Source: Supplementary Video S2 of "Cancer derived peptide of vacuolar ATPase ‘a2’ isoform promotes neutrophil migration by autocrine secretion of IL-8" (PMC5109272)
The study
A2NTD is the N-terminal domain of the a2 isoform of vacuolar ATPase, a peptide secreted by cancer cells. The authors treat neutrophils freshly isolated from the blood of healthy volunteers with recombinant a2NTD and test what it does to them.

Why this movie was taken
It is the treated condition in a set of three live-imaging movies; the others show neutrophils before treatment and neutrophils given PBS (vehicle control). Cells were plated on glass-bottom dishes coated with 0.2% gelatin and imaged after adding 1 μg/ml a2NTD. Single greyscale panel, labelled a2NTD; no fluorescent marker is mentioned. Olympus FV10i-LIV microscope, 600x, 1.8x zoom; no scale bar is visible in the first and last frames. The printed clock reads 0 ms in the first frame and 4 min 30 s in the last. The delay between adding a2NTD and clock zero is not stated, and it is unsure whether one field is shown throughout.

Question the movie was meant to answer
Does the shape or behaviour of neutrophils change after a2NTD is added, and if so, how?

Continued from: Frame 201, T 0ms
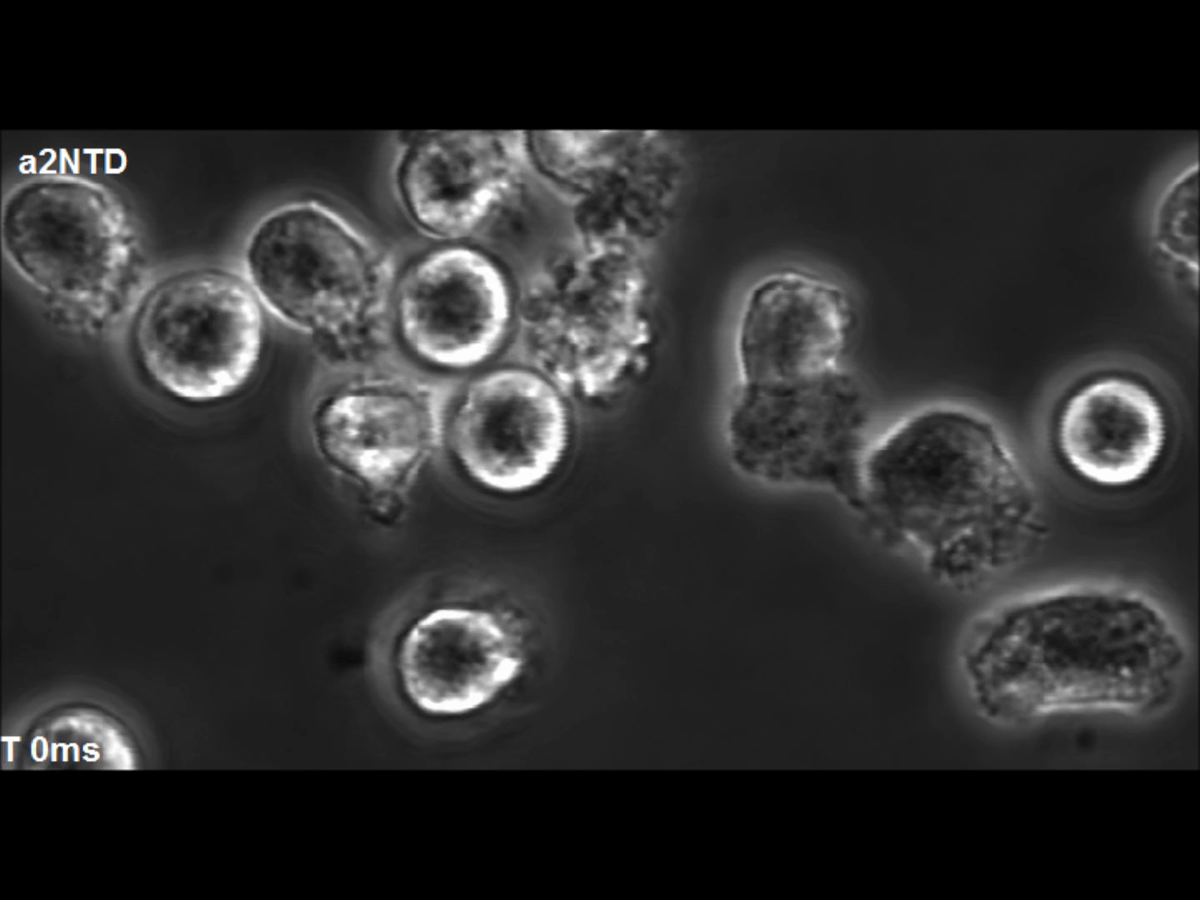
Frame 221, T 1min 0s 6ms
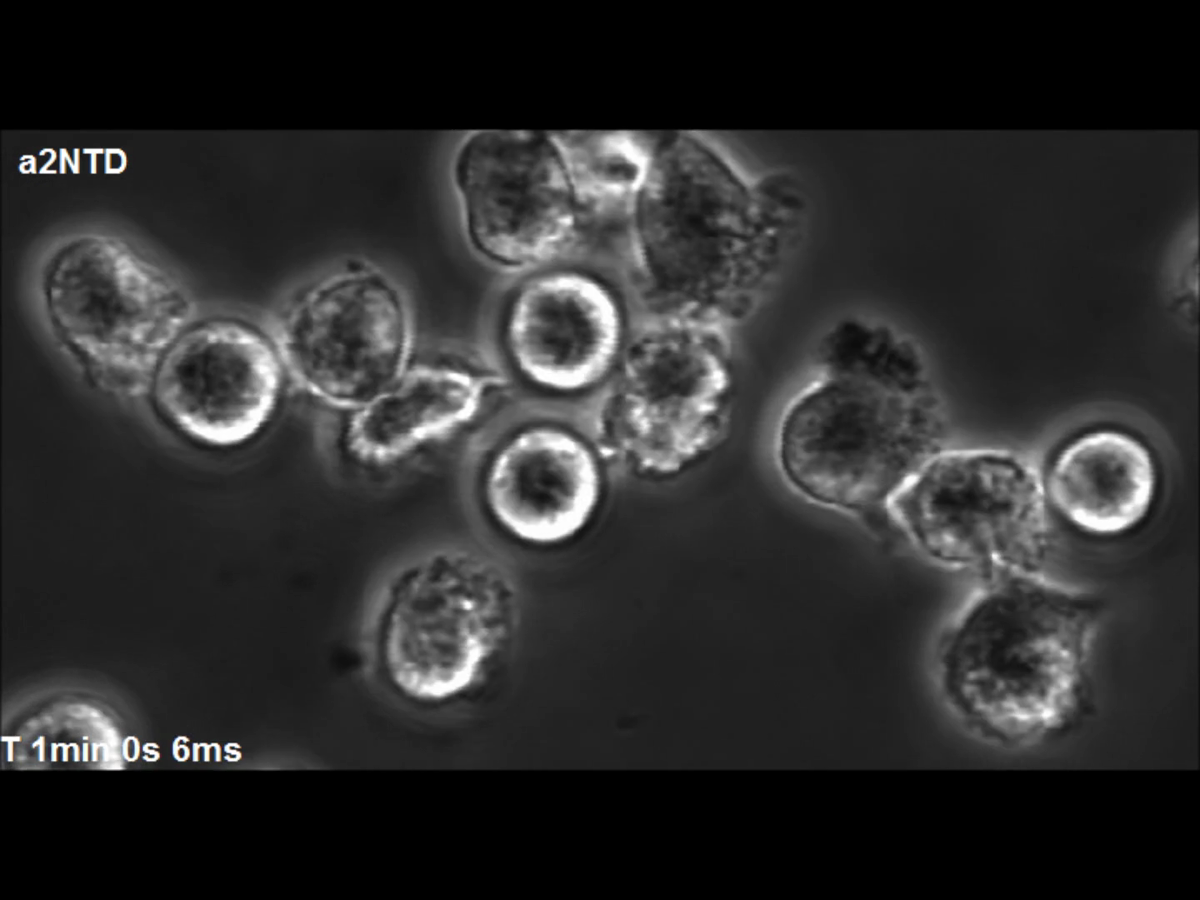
Activated neutrophils move their fronts around faster than they commit to a direction. The isolated lower cell moves its ruffles to the opposite side by 30 s and back toward the first by 1 min, so Rac-driven actin probably flares at one edge, collapses and restarts elsewhere. The upright cell with a sheet below appears to shift its body into that sheet by 30 s, then builds dark, folded ruffles on the opposite side. The far-left cell withdraws its ruffles and rounds up, then spreads again, so activation can reverse and return within a minute.

Contractility also changes. The smallest cell in the cluster loses its blunt process and narrows into a spindle with a fine point, perhaps a retraction fibre, while the lower-right cell fans out, then becomes compact.

The round neutrophils stay smooth among ruffling neighbours, so contact still doesn't activate them. Three of them shift about half a diameter roughly the same way, which fits flow, while the one enclosed by the cluster moves about a diameter nearly across that path, so crawling neighbours may be pushing it. The lower-left cell barely moves, which argues against stage drift.

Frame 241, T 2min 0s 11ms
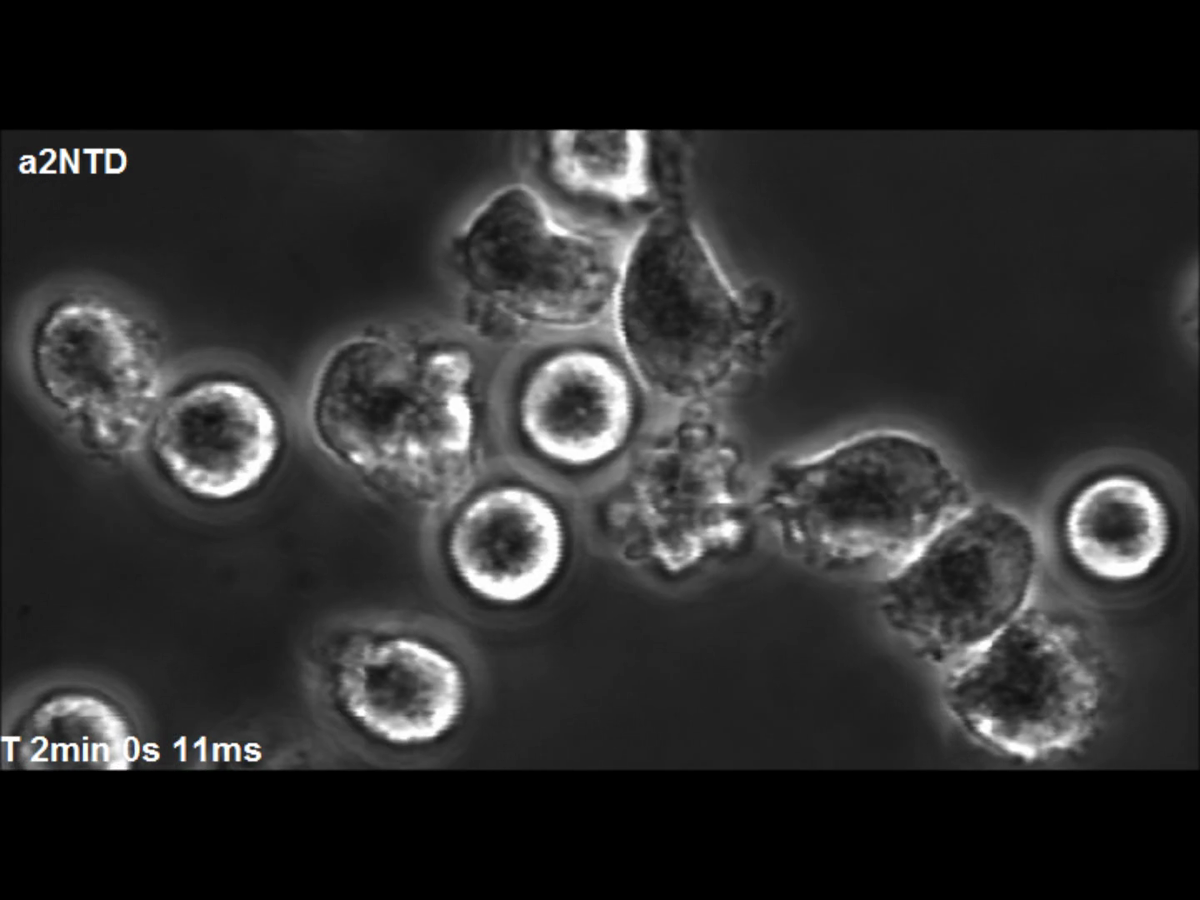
Contraction and protrusion keep alternating, but a few neutrophils now look more polarised. The right-hand neutrophil at the top has smooth sides narrowing to a tail as its body moves away from it, which fits a squeezing rear. It still puts out knobs to one side, so its front isn't exclusive. Its left neighbour contracts at 1 min 30 s, then flattens again. The upright cell loses its folded ruffles by 1 min 30 s and turns, with ruffles near the central ruffled cell by 2 min. That central cell is again knobbly nearly all round, as it was at 30 s, so blebbing may accompany ruffling.

The small spindle cell withdraws its fine point and becomes compact, then by 2 min its bright lobes overlap the flattened cell beside it. The larger cell may be spreading over or under it; neither engulfment nor fusion can be inferred.

The round neutrophils stay smooth, and four travel broadly the same way by unequal distances while the lower-left cell barely moves. This again fits flow, so pushing by neighbours isn't needed to explain this interval.

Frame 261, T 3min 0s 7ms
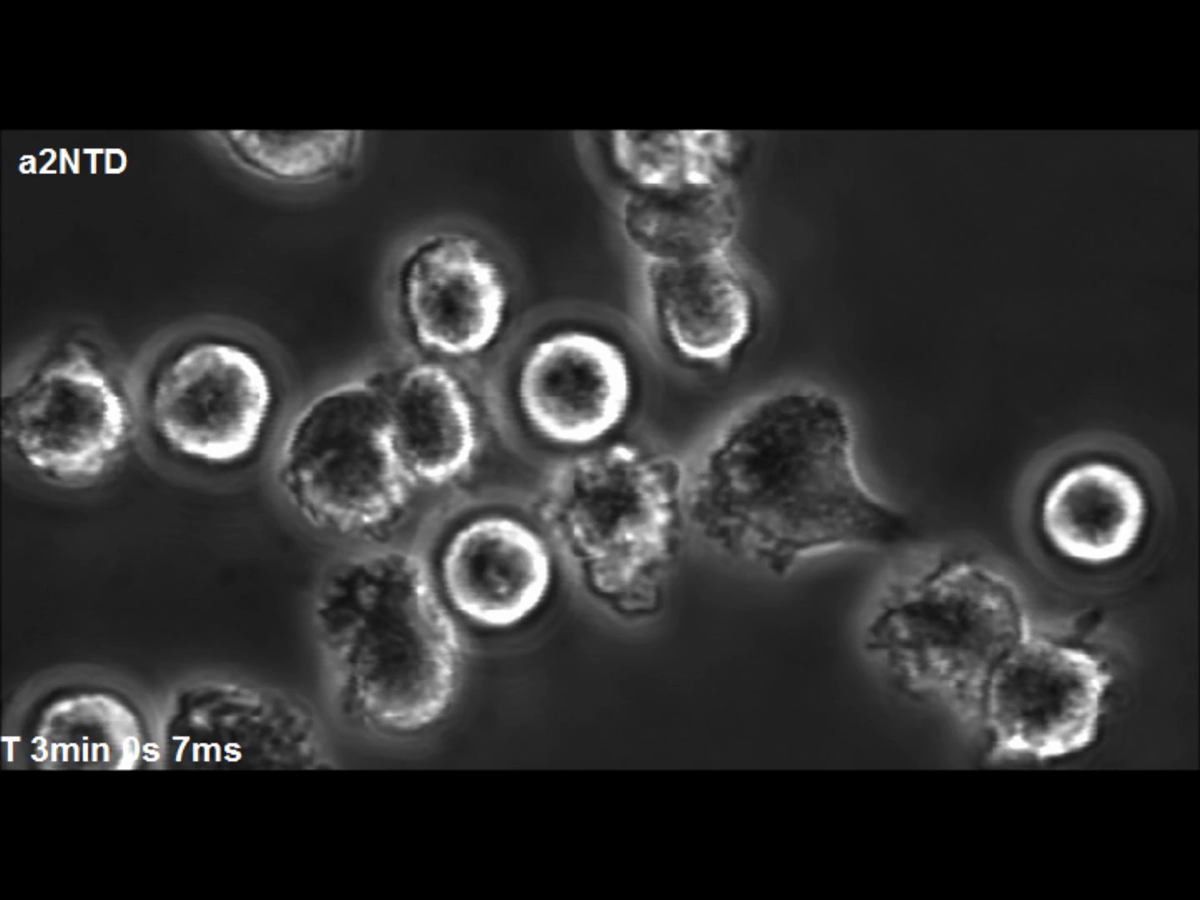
The polarised neutrophils now differ in how long they hold a direction. The upright cell commits best: it gathers dark, folded ruffles on the side toward the central ruffled cell by 2 min 30 s. By 3 min it has a broad front there and a narrow tail toward the two neighbours it has left, probably with Rac-driven actin in front and a myosin-squeezed, integrin-held rear.

The right-hand top cell instead rounds up beside a dark stalk, and by 3 min a broad, granular region fills the stalk's place as the body shrinks. Its "tail" may therefore be becoming a new front, although an overlapping cell could look similar. Its left neighbour contracts from flattened to compact, while the isolated lower cell elongates and flattens behind a ruffled end.

The small former spindle cell reappears as a separate, haloed oval, so its overlap was temporary. Smooth neutrophils still don't activate, and they now shift only slightly and not all the same way, so steady flow explains their motion less well here.

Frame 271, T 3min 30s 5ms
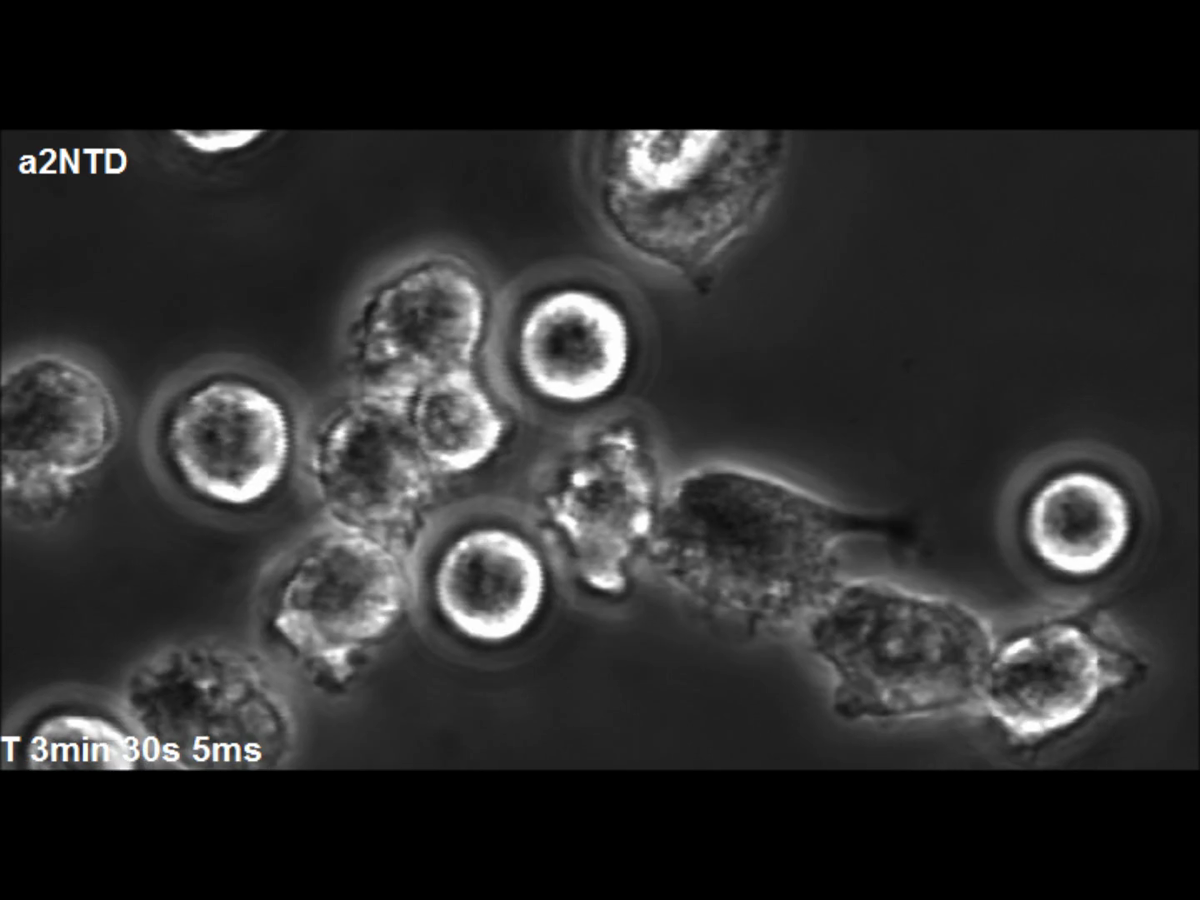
The upright neutrophil keeps its direction and now visibly works against its own rear. Its body advances into contact with the central ruffled cell while the tail tip stays put, stretching the tail to a thin, dark strand. Integrins probably still hold that tip while myosin squeezes the rear. The central cell narrows into knobbly, bright folds, which fits contraction, though being pushed is possible.

At the top, the smaller body disappears as the granular sheet widens, leaving only a point near its former place. This supports the tail-turned-front reading, though the bright cell overlapping the sheet hides whose membrane is whose.

The formerly isolated lower cell moves into its ruffled end and reaches the cluster, leaving a knob behind it that could be a rear or a new protrusion. The cluster's upper cell flattens again, with ruffles facing away from its round neighbour. That neighbour and another smooth cell shift in opposite directions, so steady flow now fits poorly; jostling is likelier.

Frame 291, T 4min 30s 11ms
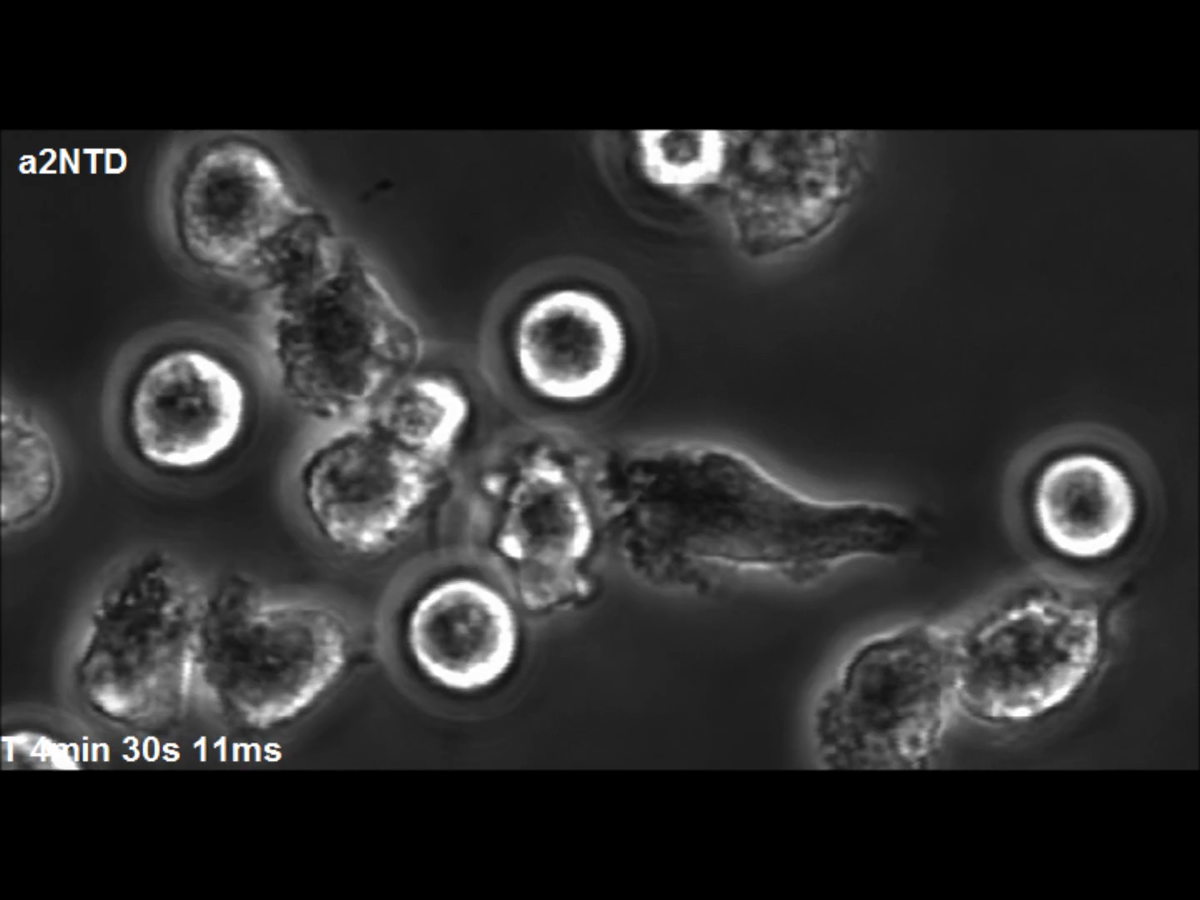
The activated neutrophils keep redirecting protrusion while some rear attachments hold. The formerly isolated cell reverses: by 4 min a broad, dark, ruffled sheet occupies the side where its knob was, and by 4 min 30 s it has left the cluster and lies against another ruffled neutrophil, one that came in from the lower edge, so that knob was probably a new protrusion.

The upright neutrophil bends by 4 min, then stretches to nearly three round-cell diameters, its ruffles reaching the central cell. Its tail tip hardly moves, but the thin strand thickens as granular cytoplasm fills it. Integrins probably still hold the tip, while rear squeezing has weakened.

At the top, the bright neutrophil emerges as a smooth, round cell beside the departing sheet, so these were two overlapping cells, and rounding recurs amid activation.

The smooth neutrophils stay round. The lower one shifts the same general way as the advancing central cell, which fits pushing, while another barely moves. The uneven response persists to the end. PBS-treated neutrophils on the same gelatin stay round throughout their movie, so the ruffling and elongation go with a2NTD treatment, although not every treated cell responds.

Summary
Neutrophils change shape when actin protrusion, myosin contraction and integrin adhesion overcome or redirect the cortical tension that keeps resting cells round. These molecules are inferred from other work, not imaged here.

In the first recording, imaged every 30 s like the others, nearly all cells begin round and mostly drift passively until 2 min. By 3 min 30 s one has flattened and moved about 1.3 cell diameters against the drift, probably by crawling, and several ruffle; by 4 min 30 s more have joined.

The clock then restarts twice on new cell arrangements, probably separate recordings, with some cells already activated. In the second, a narrow extension becomes the new front by 2 min, and by 3 min two central cells are elongated. In the third, ruffles switch sides within 30–60 s; one cell polarises from 3 min and stretches to nearly three round-cell diameters by 4 min 30 s, its tail tip almost fixed. Some activated cells round up, and some of these spread again. Smooth round cells persist in all three recordings.

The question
Neutrophil shape and behaviour do change after a2NTD is added: many cells go from round and drifting to flattened, ruffled, elongated and, in some cases, crawling. The first recording shows the onset best (0 ms to 3 min 30 s). The second at 3 min and the third at 2 min and 4 min 30 s show stronger activation, but cannot be read as later stages because their time after treatment is unknown.

The companion movies point to the treatment. On the same gelatin, PBS-treated neutrophils stay round and unruffled for 38 min and untreated ones for 12 min, though both drift slowly. Gelatin, handling or drift alone therefore does not readily explain the activation. Limits remain: the controls were imaged only every 80 s, so a brief protrusion could be missed; these are selected fields; and PBS does not control for contaminants in a recombinant protein. In related work a2NTD was made in E. coli, cleared of endotoxin, and kept its activity with polymyxin B (PMC7053242), but the batch used here is not known. A heat-inactivated a2NTD control would help.

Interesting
1. Smooth cells stay round even while touching ruffled ones. They could be late responders, as some cells in the first recording were, unresponsive or dying neutrophils, or contaminating leukocytes. The pattern is certain; their identity is not. Test with longer tracking, CD66b and CD16 staining, a viability dye and staining for bound a2NTD.

2. Protrusions often switch sides, and narrow extensions can become fronts (second recording, by 2 min). A stimulus without a gradient could activate Rac without settling polarity. In neutrophil-like HL-60 cells, uniform Rac activation drives actin assembly without polarity, whereas uniform PI3K activation does polarise them (PMC2518103). I am confident of the switching, but not of the mechanism. Test with PI3K, Rac and RhoA biosensors in HL-60 cells, comparing uniform a2NTD with a gradient.

3. Some tail tips stay fixed while bodies advance or turn (third recording, 3 min 30 s to 4 min 30 s). Integrin release may lag behind protrusion, or rear contraction may be weak: mouse neutrophils lacking filamin-A activate RhoA poorly and fail to retract their tails (PMC3808352). Either could slow migration. The anchoring is fairly certain; its cause is a guess. Test by imaging adhesion with interference reflection microscopy, blocking β2 integrins and inhibiting ROCK.

